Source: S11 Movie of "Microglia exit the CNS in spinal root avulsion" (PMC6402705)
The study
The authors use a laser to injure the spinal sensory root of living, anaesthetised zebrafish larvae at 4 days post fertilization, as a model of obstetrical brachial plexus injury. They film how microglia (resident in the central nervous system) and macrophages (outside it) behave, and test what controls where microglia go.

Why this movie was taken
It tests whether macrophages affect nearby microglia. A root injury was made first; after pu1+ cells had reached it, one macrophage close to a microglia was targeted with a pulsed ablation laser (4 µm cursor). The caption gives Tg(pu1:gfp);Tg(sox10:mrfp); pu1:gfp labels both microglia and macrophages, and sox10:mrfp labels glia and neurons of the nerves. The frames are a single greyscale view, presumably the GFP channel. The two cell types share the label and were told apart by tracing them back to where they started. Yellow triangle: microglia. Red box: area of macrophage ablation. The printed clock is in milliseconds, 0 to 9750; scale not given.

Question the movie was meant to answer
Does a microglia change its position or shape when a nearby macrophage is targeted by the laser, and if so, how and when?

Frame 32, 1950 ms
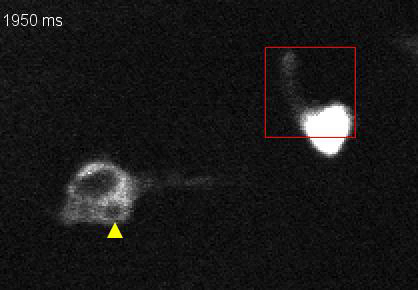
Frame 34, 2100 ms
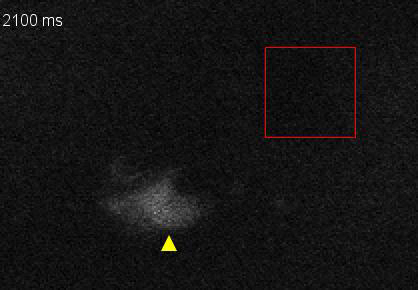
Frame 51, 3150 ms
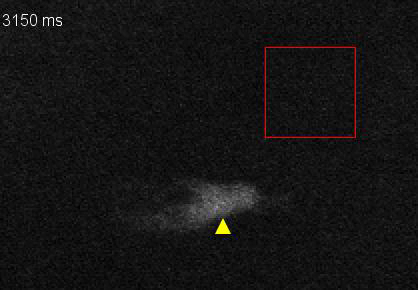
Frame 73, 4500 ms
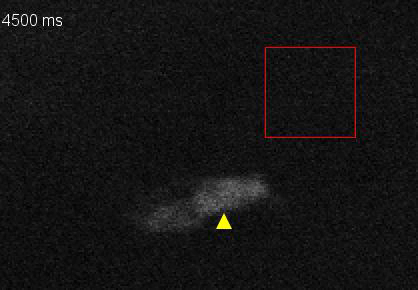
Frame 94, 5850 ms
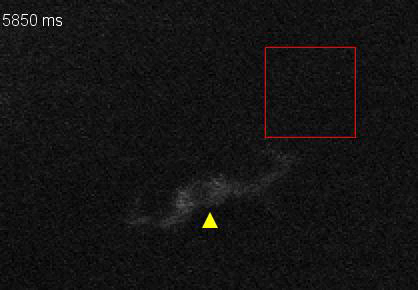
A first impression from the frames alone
The microglia advances along a lane its process had already explored, and turns toward the macrophage's site only later. Seen: before ablation a thin straight strand runs from the microglia past the underside of the macrophage, roughly parallel to its later path rather than straight at the macrophage body. From 2100 to about 4650 ms the bulk of the cell moves mostly along this lane, slightly below it. The front only slightly passes the strand's earlier faint reach. Only at about 4950 ms does it extend obliquely to the macrophage's former place. Inference: there may be two phases. In the first, the body moves into territory already chosen before the laser pulse. In the second, the cell turns toward the site. If so, only the second phase shows clear directional information about ablation, and the first could be release of a poised cell or movement that was already coming. The step at 2100 ms also includes a tissue or focus jump, so the start of the first phase is uncertain.

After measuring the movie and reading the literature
Microglia's 'two-phase advance' may be laser-induced shift
In the one film of this experiment, a microglia shifts sideways and later briefly stretches toward a lasered macrophage's place, but both movements are about a hundred or more times faster than these cells crawl, the first happens with a change across the whole view, and the second largely reverses in about a second, so the film cannot show a cell following a path it had chosen.

The tests that would decide this could not be run: there is no z-stack or tissue channel through the pulse, no comparable sham or off-axis movie, and the control figure S19 was not available. Everything here concerns one cell and one ablation.

The first reader saw the microglia slide along a line its own process had occupied, then turn to the macrophage's former place. That would mean a cell that first follows a path chosen before the wound and only later reads the wound's position.

The pixels support part of it. The body moves almost horizontally until about 3300 ms, stands nearly still until about 4650 ms, then stretches obliquely up to 5100 ms. Headings are about 0°, then 29° for the body and 53° for the tip; the macrophage lay 17-35° upward and the strand pointed 3° upward. But the lane is loose. The body first lies 3-4.5 µm below the strand and covers under half of it, and the strand ends about 6.6 µm short of the macrophage. The long strand also appears only at 300-450 ms, when the focal section seems to change before any laser pulse.

Active migration then meets a physical limit. The first step is about 39 µm/s, the slide 6 and the tip's stretch 16. The authors' microglia move 203.58 µm/h, and others report 2.7 µm/min. One of the two episodes, the first, coincides with a change outside the cell: the only landmark vanishes and later regains its brightness, and the cell-free background changes. The second episode has no clear field-wide step, but it largely reverses within 0.9 s; some of that reversal may be the front leaving focus, since the cell dims. The stills of Fig 4E step over it.

The simplest account is that the pulse shifted or refocused the tissue, which then settled: about 75% for the first episode and about 50% for the second. The cause is inferred; pulsed lasers are known to damage nearby tissue through bubbles, but none is seen here. Against this reading, the cell stays about 10 µm away while the landmarks partly recover, the corner object returns slightly displaced, and the background never fully recovers. A brief aimed protrusion is unlikely but not excluded.

In S10 a microglia with a long process along a tract reaches the injury and later extends beyond the boundary, over hours. Process first and body later is already known in mouse cortex. The idea is ordinary at ordinary speeds; this movie does not test it.

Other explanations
(1) Printed clock wrong, so this is ordinary crawling: about 8%. For: would cure the speed problem. Against: Fig 4E labels the sequence -2.25, 0, 3.5 and 7.0 s and the text says 'within seconds'; the first jump is field-wide.
(2) Active two-phase response, body along a chosen process and then a turn (the first reader's reading): about 5%. For: the two headings differ. Against: speed, 31-47% strand coverage during the slide, reversal of the turn, focus-dependent strand.
(3) Only the late stretch is active, a protrusion toward the site at 4.8-5.1 s: about 12%. For: it points at the site; no clear field-wide step then. Against: 7 µm of tip travel in 0.45 s, against 0.8-1.0 µm/min for processes; it reverses.
(4) Elastic recoil or contraction of the microglia, perhaps guided by its anchored strand: about 10-15%. For: saturating slide, rough alignment with the strand, late retraction. Against: does not explain the landmark's disappearance.
For phase 2 about 15% is left as undetermined.

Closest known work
Nearest on the idea: PMC13476746 (opened, passages): mouse cortex laser lesion; fine processes extend toward the lesion before the cell body moves, and migrating cells form a leading process. Same: process first, body later. Differs: minutes to hours (processes 0.8-1.0 µm/min, bodies 3-4.5 µm/h), and the process forms after the lesion. What would be left as new is a process that exists before the wound setting the first displacement; this film does not establish it.
PMC6402705 (source; opened, passages): same movie, without the lane or turn.
PMC4553390 (opened, passages): zebrafish spinal microglia after laser ablation of neurons, 1.5 to 2.7 µm/min; gives ordinary speeds.
PMC9674339 (opened, passages): zebrafish brain microglia engulf neurons at tips of long branches or at the soma; related only.
PMC8476025 (opened, passages): pulsed-laser cavitation bubbles mechanically damage surrounding fly tissue; makes a mechanical effect plausible but does not show this displacement.

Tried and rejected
Threshold tip tracking before ablation flickered between x~150 and ~205 because the strand is near threshold; replaced by time-averaged ridges. The block step test finds the 2100 ms change (50 of 138 blocks; it includes the corner object, and its four-image window smears the step) but finds no clear change at 4950 ms, so no whole-field jump is claimed at the turn. Bleaching was rejected for the corner object only; it was not excluded for the microglia, which dims and stays dim. S1 was opened for tissue displacement at ablation, but it scrolls and is edited, so it was not used. S5 and S10 triangle tracks were not turned into speeds because no scale was read for them.

